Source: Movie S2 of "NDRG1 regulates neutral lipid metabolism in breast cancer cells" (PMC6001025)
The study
The authors raise or lower the level of the protein NDRG1 in a panel of human breast cancer cell lines and test the effects on growth, survival, cell shape and lipid handling. Knockdown is by stable lentiviral shRNA.

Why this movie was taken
It is one of three control movies (S1–S3), to be compared with three of NDRG1-knockdown cells (S4–S6). The cells are cultured SKBR3 human breast cancer cells labelled only "control"; from the text this should be the shRNA against GFP, which has no target in these cells. Single-panel, label-free phase contrast, with no fluorescent marker. Cells were plated in 6-well plates, left 24 h to attach, refed, and filmed in a chamber with warmed, humidified 5% CO2. The methods give one image every 10 min for 48 h, but the file has 413 frames (about 69 h at that interval), so the exact timing is unsure. No clock or scale bar is visible in the frames supplied.

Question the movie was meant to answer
How do control SKBR3 cells behave over time in shape, size and division, as a baseline for the knockdown cells?

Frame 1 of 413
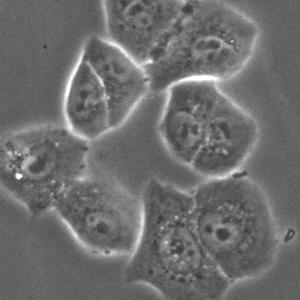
These are SKBR3 cells, a HER2-amplified epithelial breast cancer line in which, from other work, HER2 signalling drives both proliferation and fatty acid synthesis. NDRG1 is a stress-responsive protein linked elsewhere to vesicle and lipid trafficking. The authors will deplete it in matching movies, so these control cells, with NDRG1 presumably intact, set the baseline for spreading, size and division.

At the start the cells are attached, spread and apparently in interphase. About ten cells lie in a loose, open group, and none is rounded up for mitosis. Their nuclei are intact, with large dark nucleoli, which fits active ribosome production in growing cells. Most cells sit in close pairs with a thin shared border, perhaps sisters from recent divisions, though neighbours that simply met would look the same. In the pair at the centre right the border is only partly visible, so a binucleate cell is possible. SKBR3 is known to lack E-cadherin, so these contacts probably do not rely on it.

Refractile granules cluster around several nuclei, most densely in the cell at the left edge. They could be lipid droplets or endosomes and lysosomes, which phase contrast alone cannot separate. Cell-free substrate remains between the pairs, leaving room to spread, move and divide.

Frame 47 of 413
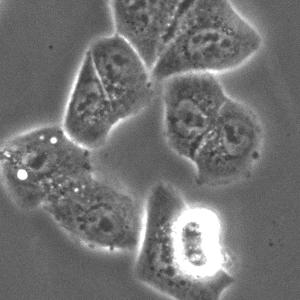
One cell, the right-hand member of the lower pair, has entered mitosis. Its margin draws into points from about frame 28, yet its nucleus and large nucleoli stay visible through frame 37; by frame 39 it is rounded and highly refractile. De-adhesion thus takes some 90 nominal minutes, but the final collapse only about 20. In other cells, Cdk1 loosens focal adhesions while RhoA-driven cortical tension and osmotic swelling round the cell. At frame 47 it is elongated with a slight waist, which suggests anaphase or early cytokinesis, though the halo hides the chromosomes and no separated daughters are visible. A small ruffled or blebbing patch lies at its side. Death is possible but less likely.

Its partner stays spread, so the two are not in step. The centre-right pair now shows a longer border and a notch, favouring two cells over the binucleate cell I suggested, and it extends a thin lamella toward the vacated space. In the left-edge cell, round refractile bodies have enlarged, probably lipid droplets or vacuoles.

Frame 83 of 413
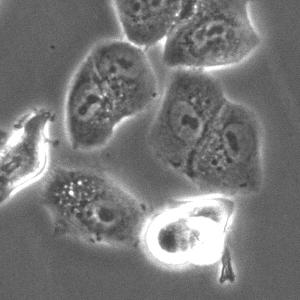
The rounded cell completes its division, which rules out the death I had kept open. A deep furrow splits it by frame 48, about 90 nominal minutes after rounding; both halves bleb heavily at frames 49 and 50, and by frame 53 they are two smooth refractile daughters of similar size. In other cells, RhoA-driven actomyosin closes this furrow. The daughters recover unequally: the upper flattens into an angular shape by frame 65, while the lower stays rounded and only elongates, probably from slower re-adhesion in the crowded space.

Their spread neighbour draws in its margin, then collapses into a large refractile body between frames 79 and 80. It has probably entered mitosis, about 40 frames behind its neighbour, but overlap with the lower daughter hides its chromosomes and death remains possible.

The left-edge pair, borderless before, breaks apart between frames 65 and 83, proving two cells. One contracts into a thick, refractile body, which could be migration, early rounding or stress. The other stays spread, its bright granules gathered on the side of the lost contact; these may be lipid droplets. The centre-right pair spreads into the gap.

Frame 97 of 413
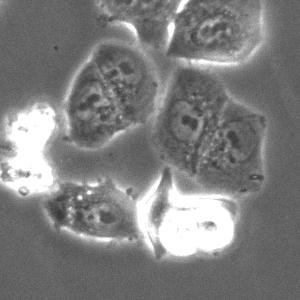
Two more cells go through division-like shape changes, again out of step. The cell that left the left-edge pair is a smooth sphere by frame 85, so its contraction was mitotic rounding. It stays round through frame 95, about 100 minutes nominally, then becomes two similar, heavily blebbed lobes by frame 97. This is probably cytokinesis: in other cells, high cortical tension makes blebs at the poles as the equator constricts. Apoptosis also blebs, so re-spreading must decide.

The lower cluster gives a precedent. Its large round cell elongates and blebs by frame 88, yet by frame 92 a smooth-edged cell has emerged, and by frame 95 it is a re-attached spindle. That argues against death there and favours division. Its presumed sister lies among the cells still rounded, where overlap prevents tracing.

The granule-rich partner narrows, with pointed, brighter margins, as the first cell did before rounding, though simple retraction is possible. The central pairs keep intact interphase nuclei.

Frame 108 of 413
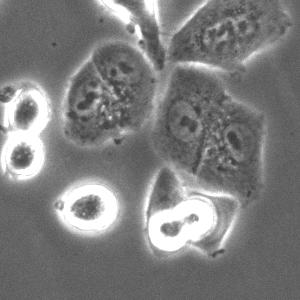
The left-edge cell has completed cytokinesis, so its blebbing was mitotic rather than apoptotic. By frame 99 only a narrow bridge joins the lobes, and by frame 103 most blebs have gone, leaving two smooth, similar daughters. They stay round through frame 108, though their widening dark centres suggest early flattening. In other cells, blebs are withdrawn as actin cortex reassembles beneath the membrane.

The granule-rich partner now rounds up as well, settling the retraction I had left open in favour of probable mitosis. Its margin draws in over frames 99 to 104, leaving spiky projections, probably retraction fibres on remaining adhesions; then it becomes smooth and refractile within two frames. It follows its partner by about 20 frames (3.5 hours nominally), consistent with sisters.

In the lower cluster, the spindle cell spreads into a broad wedge. Two cell bodies remain round, perhaps still bridged or merely overlapping. Above, one cell retracts into a tapered tail, likely migrating, while the central pairs stay in interphase.

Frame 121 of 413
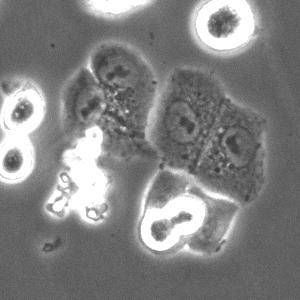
The granule-rich cell has probably gone from metaphase into anaphase and cytokinesis. It stays a smooth sphere through frame 117, then elongates with blebs at both ends by frame 119 and is an irregular, heavily blebbed mass by frame 121. Its presumed sister blebbed before forming two smooth daughters, so division is favoured. However, this blebbing is more extreme and no furrow or paired daughters are clear, so apoptosis remains possible.

The upper-right cell probably enters mitosis. Its nucleoli lose definition as it withdraws over frames 112 to 119, leaving adherent fibres and fragments; it is round by frame 121. The tapered cell above also withdraws its tail and becomes a refractile body, so rounding may explain what I called migration.

The earlier daughters at the left have not flattened, contrary to my reading, and the lower pair stays rounded and closely joined. Re-spreading is therefore slow, perhaps from delayed re-adhesion or abscission. The central-left pair, still in interphase, extends a lamella to its neighbours.

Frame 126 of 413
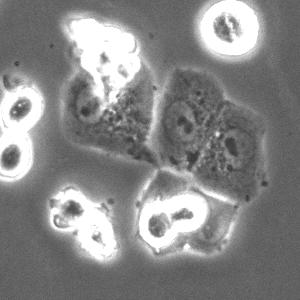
The granule-rich cell most likely completes cytokinesis, and its vigorous surface activity now looks more like division than the apoptosis I kept open. Its blebbed mass pinches into two lobes by frame 122, puts out thin, dark, changing sheets over frames 123 to 125, and by frame 126 is two compact, touching bodies with far fewer blebs. The sheets are probably early lamellipodia, which in other cells are built by Rac-driven actin as the cortex relaxes after mitosis. Lasting re-spreading is still needed as proof.

A blebbing cell from above pushes over the central-left pair. The upper cell of that pair stays flat, its nucleus visible at frame 125, so it is being covered rather than rounding up. Two refractile bodies at frame 123 suggest the arrival is dividing, but its origin is partly out of view.

The upper-right cell remains round; a bright cleft in its dark centre may reflect chromosome arrangement, though not a clear anaphase. The left daughters remain rounded.

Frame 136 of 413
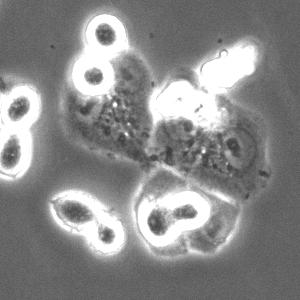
The upper-right cell divides, confirming its rounding as mitosis. It is still a sphere at frame 131, but by frame 133 it is two elongated bodies joined by a bridge. It thus spent roughly two hours round, then split within about 20 minutes at the nominal interval. The daughters bleb and ruffle heavily at frame 134 and are more compact by frame 136. One has moved onto the left cell of the centre-right pair, which stays spread beneath it. Spindle elongation and cortical contraction probably push the daughters apart.

The blebbing arrival above the central-left pair resolves into two smooth round daughters by frame 133, supporting division. A small extra lobe seen at frames 128 and 129 is apparently resorbed, perhaps a large bleb. The granule-rich cell's progeny also become smooth by frame 131, making apoptosis unlikely; the upper one lengthens, but neither has flattened.

The left-edge and lower pairs remain rounded and closely joined, so quick cleavage contrasts with slow re-spreading.

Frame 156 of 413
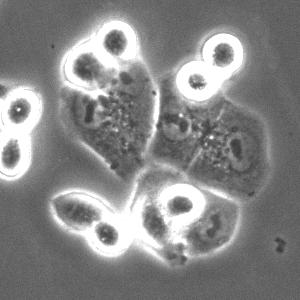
The newest daughters finish calming their surface, while re-spreading begins in older ones, usually one sister at a time. The upper-right pair, blebbing heavily at frame 136, is mostly smooth by frame 143 and then stays round and touching, probably as cortical tension becomes even again. The flat cell beneath them keeps an intact nucleus.

In the lower cluster, one of the two round bodies loses its bright rim and flattens by frames 149 to 156, while the other stays round. Above the central-left cells, the lower daughter likewise widens into a wedge from about frame 149, ahead of its sister. Resting on a neighbour rather than on plastic may delay adhesion. Yet the left-edge daughters, about nine nominal hours after cleavage, remain round too, so crowding alone may not explain it.

A straight border now clearly separates the centre-right pair. The border between the central-left nuclei, plain in earlier frames, is lost among granules here, probably because their thin margins overlap; they remain two cells, with a pointed process toward the lower cluster.

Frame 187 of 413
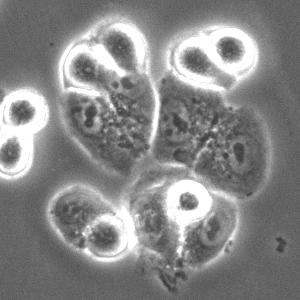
Post-mitotic re-spreading now dominates, and no cell rounds up anew. In the upper-right pair, both daughters shift off the flat neighbour's edge by about frame 171; one then becomes teardrop-shaped and by frame 187 has a thin lamella, while its sister stays round. Regaining plastic probably lets integrin adhesions form and Rac-driven actin push the margin outward. The pair above the central-left cells also lengthens and gains thin margins.

Beside the lower cluster, one daughter keeps its bright rim until frame 166, then flattens and shows a nucleus with nucleoli, as expected after interphase resumes; its sister begins to lose its rim by frame 187. Yet the left-edge pair remains round nearly 15 nominal hours after cleavage, as does one cell atop the lower cluster, so weak adhesion, persistent tension or damage is possible.

The centre-right cells stay in interphase, with granules crowded near their contact. Their upper border fades, probably through membrane overlap; fusion is not shown.

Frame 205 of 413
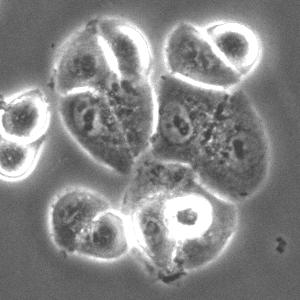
Delayed re-spreading now reaches nearly every daughter pair, again one sister first. In the upper-right pair, one daughter loses its bright rim over frames 196 to 202 and shows nucleoli, while its sister stays round against a straight shared border. Above the central-left cells, the left daughter flattens similarly by about frame 199; its sister remains thick. Beside the lower cluster, the second daughter also flattens and shows nuclear detail. New adhesions probably let actin-driven protrusion outcompete cortical tension.

By frame 205 the left-edge daughters put out thin margins, the upper one ruffled, about 18 nominal hours after cleavage. This makes lasting damage less likely. The cell atop the lower cluster still does not spread; poor access to plastic, arrest or damage remain possible.

The border between the central-left nuclei shows again as a fine beaded line, as expected of two cells whose margins shift over each other. The centre-right border reappears at frame 196, then fades again, fitting shifting membrane overlap rather than fusion.

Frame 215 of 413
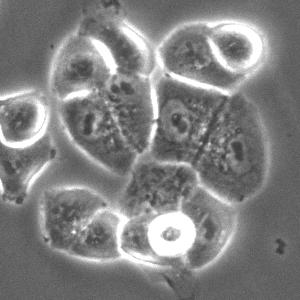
Re-spreading now reaches the last daughter pair, again one sister first. The lower left-edge daughter stays compact through about frame 208, sends out a dark foot at frame 210, and is flat with visible nucleoli by frame 212. Eighteen nominal hours of waiting thus end within about 40 minutes, as if spreading accelerates once a protrusion grips the plastic. Lasting damage is now unlikely for this daughter; its sister stays round.

Protrusion also resumes at the group's outer edge. The right-hand daughter above the central-left cells pushes out a ruffled sheet by frames 213 to 215, and a similar thin sheet extends from the lower cluster's tip. Rac-driven actin probably powers both.

The round cell atop the lower cluster shifts mostly between frames 213 and 215, and not alone. The flat neighbour beside it, the cell that flattened near frame 156, draws in its margin at the same time. Its nuclear region still shows next to the round body at frames 212 to 214, and by frame 215 one bright outline encloses both. The contracting neighbour is probably carrying or partly enclosing the round cell, which neither spreads nor furrows. The centre-right border returns as a sharp dark line with granules on both sides, further supporting two unfused cells.

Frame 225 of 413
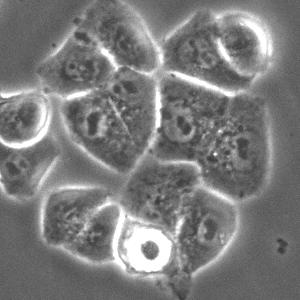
The pair above the central-left cells completes the return to a spread interphase form. The right-hand daughter loses its thick bright rim between frames 218 and 225, and its sister pushes an angular lamella toward the left-edge pair. Nuclei with nucleoli are now visible in both. Small dark ruffles appear along these margins and around the upper-right pair at frames 220 to 223, so actin-driven protrusion is probably active at the group's free edge. The lagging upper-right daughter's rim thins, but it is not yet flat.

In the lower cluster, the refractile cell and the flat neighbour stay inside one outline and move together. At frames 217 to 219 the neighbour's granular body lies at one end and the round cell at the other; by frame 225 the round cell sits in the middle, ringed by a thin margin. The cluster's other two cells, the dark granular wedge and its partner, lie outside this outline, so the margin most likely belongs to the neighbour rather than to a cell starting to spread. The round cell lies on it or partly inside it; in other breast cancer cells, mitotic cells can enter attached neighbours (PMC5505699), but depth cannot be read here. No furrow appears, and damage or arrest remains possible.

The left-edge round daughter still lags behind its flat sister. The centre-right border fades again, with both nuclei intact.

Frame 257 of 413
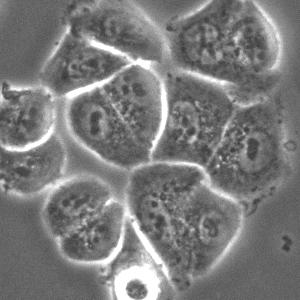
The upper-right pair finishes its return to spread interphase. The lagging daughter loses its bright rim between frames 230 and 241, some 17 nominal hours after cleavage, and granules now lie between two flat sisters with no clear border. They then push a dark process, and by frame 257 a thin ruffled sheet, along the edge of the centre-right cells, probably Rac-driven. Ruffles also appear on the outer margin there, and the centre-right border sharpens again.

The refractile cell leaves the lower cluster, moving outward between its neighbours with its flat skirt. The skirt draws out into a tapered tail toward the old contact, like the trailing edge of a migrating cell. The two cells left behind close into a broad wedge with two intact nuclei, so the four lower daughters add up only if the skirt is a separate carrier. That carrier is probably crawling with the round cell on or in it; a lamella of the round cell's own is less likely.

The last left-edge daughter begins to flatten: its rim thins, internal detail appears and a dark ruffle forms by frame 257. No cell enters mitosis.

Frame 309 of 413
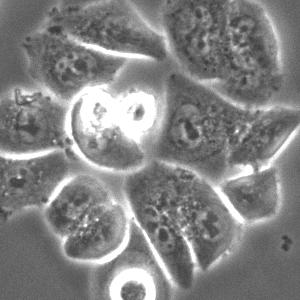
Mitosis resumes, in two cells that had stayed in interphase since the start. The outer centre-right cell is flat with clear nucleoli at frame 274, a refractile sphere by 283, two blebbing daughters by 292, and two flattened, angular cells by 300. Its neighbour keeps a single intact nucleus throughout, which settles that they were separate, unfused cells.

These daughters flatten within three nominal hours of the sphere stage, against up to 18 hours or more for earlier pairs. Slow re-spreading is therefore not a fixed trait of the line; immediate access to free plastic and surviving adhesions probably helped here.

The upper central-left cell thickens by frame 292, is round by 300 and forms two touching refractile bodies by 309, most likely cytokinesis. Its partner stays flat with its own nucleus at 300, so these too were two cells.

A bright cleft opens between the wedge's cells as their contact partly retracts. The last left-edge daughter is now flat with nucleoli, arguing against lasting damage. The refractile cell on its flat carrier neither divides nor flattens.

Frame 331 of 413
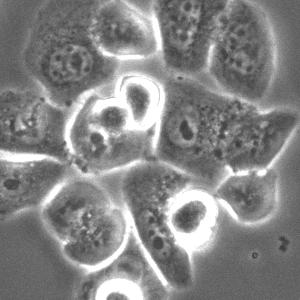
The right-hand wedge cell enters mitosis. Its outer margin frays into spiky ruffles while its nucleus stays intact, and it is still spread at frame 330; by frame 331 it is a refractile sphere, so the final collapse took no more than about 10 nominal minutes. No furrow is visible yet. Because both members of the original lower pair divided earlier, this is probably a daughter starting a second cycle, roughly 40 to 47 nominal hours later, although crowding made its lineage hard to trace.

The central-left cell's division resolves into two smooth, dark-centred daughters by frame 316. They remain round on or against their flat partner, whose edge extends into the gap and meets the centre-right cell by frame 324. Lost contact inhibition and Rac-driven actin could explain that advance, which may also limit the daughters' access to plastic.

At the upper left, one cell withdraws its tapered end and becomes compact while its neighbour broadens; retraction or early rounding is possible. The cleft between the upper-right sisters reopens, with both nuclei intact.

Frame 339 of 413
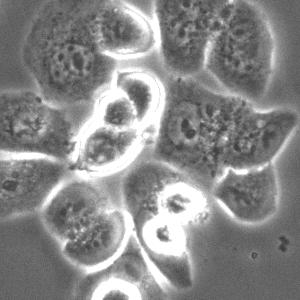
The right-hand wedge cell divides, confirming its rounding as mitosis. It stays a smooth sphere through frame 337, is elongated by 338 and is two refractile lobes by 339, so about an hour round ends in cleavage within some 20 nominal minutes. That fits a wait for spindle attachment followed by rapid anaphase and RhoA-driven furrowing, though chromosomes are not resolved. Small blebs fringe the outer daughter; the other now lies over the flat neighbour's nucleus, away from plastic, which may delay its spreading.

The flat central-left cell beneath the earlier daughters retracts from the gap it had entered. Its dark nucleolus is distinct through frame 335, then lost in granular contents as the cell narrows and gains a thick bright rim, leaving small remnants near the centre-right cell. It is probably entering mitosis about 40 frames after its partner rounded, but thickening alone could hide the nucleolus, so simple contraction remains possible. The two daughters remain rounded against it.

At the lower edge, the flat skirt around the refractile cell now shows its own dark nucleolus, so it is a separate living carrier. The compact upper-left cell has not become a sphere.

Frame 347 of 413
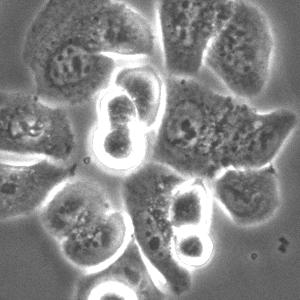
The flat central-left cell completes its rounding, so the retraction I had left open was probably entry into mitosis. It is still angular at frame 339, becomes nearly spherical by 340 and then stays smooth and refractile. The waist above it is its contact with an older daughter rather than a furrow, and no anaphase is evident. Of the two older daughters, the one beside the centre-right cell loses some of its bright rim and widens, probably starting to re-spread ahead of its sister.

The new wedge daughters calm their surfaces unequally: the upper is smooth by frame 343, while the lower stays irregular until about 346, perhaps because its cortex relaxes later. Both move outward, exposing their flat neighbour's intact nucleolus. That brings them nearer free plastic, though neither has flattened.

The compact upper-left cell re-spreads without dividing, its thick rim gone by frame 347. This was therefore reversible contraction, not the early mitotic rounding I had considered.

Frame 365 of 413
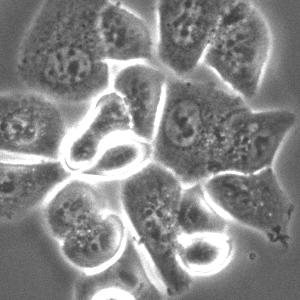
The flat central-left cell divides, confirming its rounding as mitosis and making both original partners mitotic about 40 frames apart. It is a smooth sphere at frame 347, two violently blebbing lobes by 350 and two smooth daughters by 353, so cortical tension evens out within about 30 nominal minutes of the blebbing. The right daughter then lengthens and by frame 356 has a tapered foot running under or alongside its sister, probably an early adhesion, though a residual bridge is possible. The left daughter's border with the older cell above fades by frames 362 to 365; overlap or close apposition is likelier than fusion, which is not shown.

The older daughter beside the centre-right cell finishes flattening, ahead of its sister as I suggested. The wedge daughters repeat this asymmetry: the upper is flat by frame 353, some 2.5 nominal hours after cleavage, while the lower only broadens, still refractile. Since that one faces free plastic, access alone cannot explain its delay. The lower right cell, born near frame 290, extends a ruffled, pointed lamella outward.

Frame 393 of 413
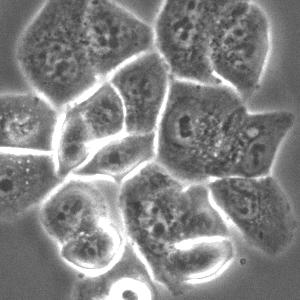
The central-left family returns to interphase form and packs into four polygonal cells, as cortical tension relaxes and spreading margins take up the spaces between them. The lagging older daughter flattens and shows nucleoli by frames 379 to 384, about 12 nominal hours after cleavage. The newer right daughter thins into a wedge with a clear nucleolus by frame 393, about seven hours after its own. Its left sister also thins but keeps some rim. A bright cleft separates that sister from the older cell above at frame 379, confirming overlap or apposition rather than fusion.

The long-round cell at the lower edge probably divides. It elongates at frame 377, becomes two bright, blebbing masses over 378 to 380, and by 388 is a smooth, smaller round body, its presumed sister largely below the field. This matches the blebbing cytokinesis of its neighbours, so the cell had advanced through its cycle without flattening; death is unlikely, though the cut-off view hides the furrow. The flat carrier's nucleolus is distinct to frame 376, showing that the carrier was not the cell in mitosis.

The upper-left cells close the gap facing the family by frame 388, and the lower wedge daughter loses much of its rim. In contrast, one daughter of the granule-rich cell compacts as its bright rim thickens, its nucleoli still visible.

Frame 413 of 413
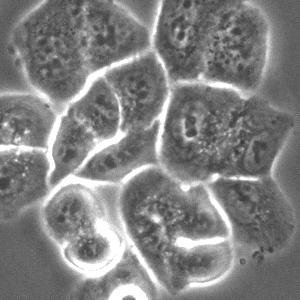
The central-left family finishes its return to interphase. The newest left daughter loses its remaining thick rim and widens into the space around it, so all four cells are now flat with visible nucleoli. The bright gap between it and its right sister narrows, mainly after frame 403, while that sister's border with the older cell above becomes broken. Relaxed cortical tension and spreading margins probably cause both; overlap is likelier than fusion.

Contacts also tighten elsewhere. The cleft between the upper-right sisters closes by about frame 400, and the smaller centre-right cell fills the notch facing them. The lower wedge daughter thins and broadens against its sister, though an outer rim remains. Their flat neighbour's nucleoli become harder to see at frame 413, but without rounding this is not evidence of mitosis.

One daughter of the granule-rich cell goes the other way. Its bright rim keeps thickening and its body compacts beside its flat sister, with nucleoli still visible; contraction or the approach to mitosis are both possible.

At the lower edge, the round body stays smooth, and a dark nucleolus shows again in its flat carrier from about frame 403. No further division appears. This control baseline combines asynchronous mitosis, brisk cleavage and highly variable re-spreading into a compact epithelial-like patch.

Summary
SKBR3 cells alternate between a flat, adherent interphase and a rounded mitosis. Loss of adhesion and rising cortical tension probably drive the rounding; RhoA-driven furrowing and Rac-driven re-spreading are inferred from other cells. Times are nominal; if the file spans the stated 48 h, they shrink by about 30%.

Ten flat founders begin in interphase. A first wave of six probable divisions runs from about frame 39 to 133 (6–22 h), some partly hidden by overlap. A spread cell collapses to a sphere within 10–20 minutes, stays round for one to two hours, then cleaves and often blebs within about 30 minutes.

Re-spreading dominates frames 136–274 (23–46 h), usually with one sister first, and takes from under two hours to more than 26 h. Four clear divisions follow at frames 283–350 (47–58 h) and a fifth probable one at frames 377–380 (63 h); the wedge cell and this last cell are probably in a second cycle. The divisions imply 20 or 21 cells by frame 413, mostly flat and polygonal along shared borders. No death is established.

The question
The movie answers partly. Control cells are flat, broad and polygonal in interphase (frames 1 and 413) and become refractile spheres in mitosis (frames 121 and 331). They divide asynchronously into two similar daughters (frames 48–53, 97–103, 131–133, 283–300 and 331–353), without a confirmed failed cytokinesis or fusion. Cell number roughly doubles.

Shape recovery is clear but highly variable (frames 136–257), so a few late frames would mislead as a baseline. Control movie S1 also contains daughters that stay round for many hours. Size is answered only qualitatively: daughters such as the central-left four look smaller than undivided neighbours, but there is no scale bar. One small field, overlap and uncertain timing limit rates, and comparison needs the knockdown movies.

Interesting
1. Sisters often re-spread hours apart, and one left-edge daughter stays round over 26 h. Unequal adhesion, delayed abscission or imaging stress could cause this. The pattern is well supported, the cause is not. Test with live actin, paxillin and midbody markers, different coatings and reduced light.

2. One lower-cluster daughter never flattens, travels with a flat neighbour that contracts around or beneath it (frames 213–257), then probably divides (frames 377–380). The neighbour's own nucleolus is distinct at frames 340–376, so a separate carrier is well supported. Whether the round cell lies on or inside it is not. Mitotic cells enter attached neighbours in MCF7 (PMC5505699), but classical entosis uses cadherin adhesion (PMC12524069) and SKBR3 has a CDH1 deletion (PMC2361216). The probable division suggests that cycling does not need spreading here. Test with confocal membrane labels, FUCCI, a viability dye and lysosomal markers.

3. The inner centre-right cell keeps an intact nucleus with prominent nucleoli and is the one founder never seen to divide, while its neighbour does (frames 283–300). It may be arrested, quiescent or slow-cycling. Non-division is fairly certain; its state is not. Test with FUCCI, p21 and EdU, plus DNA content.

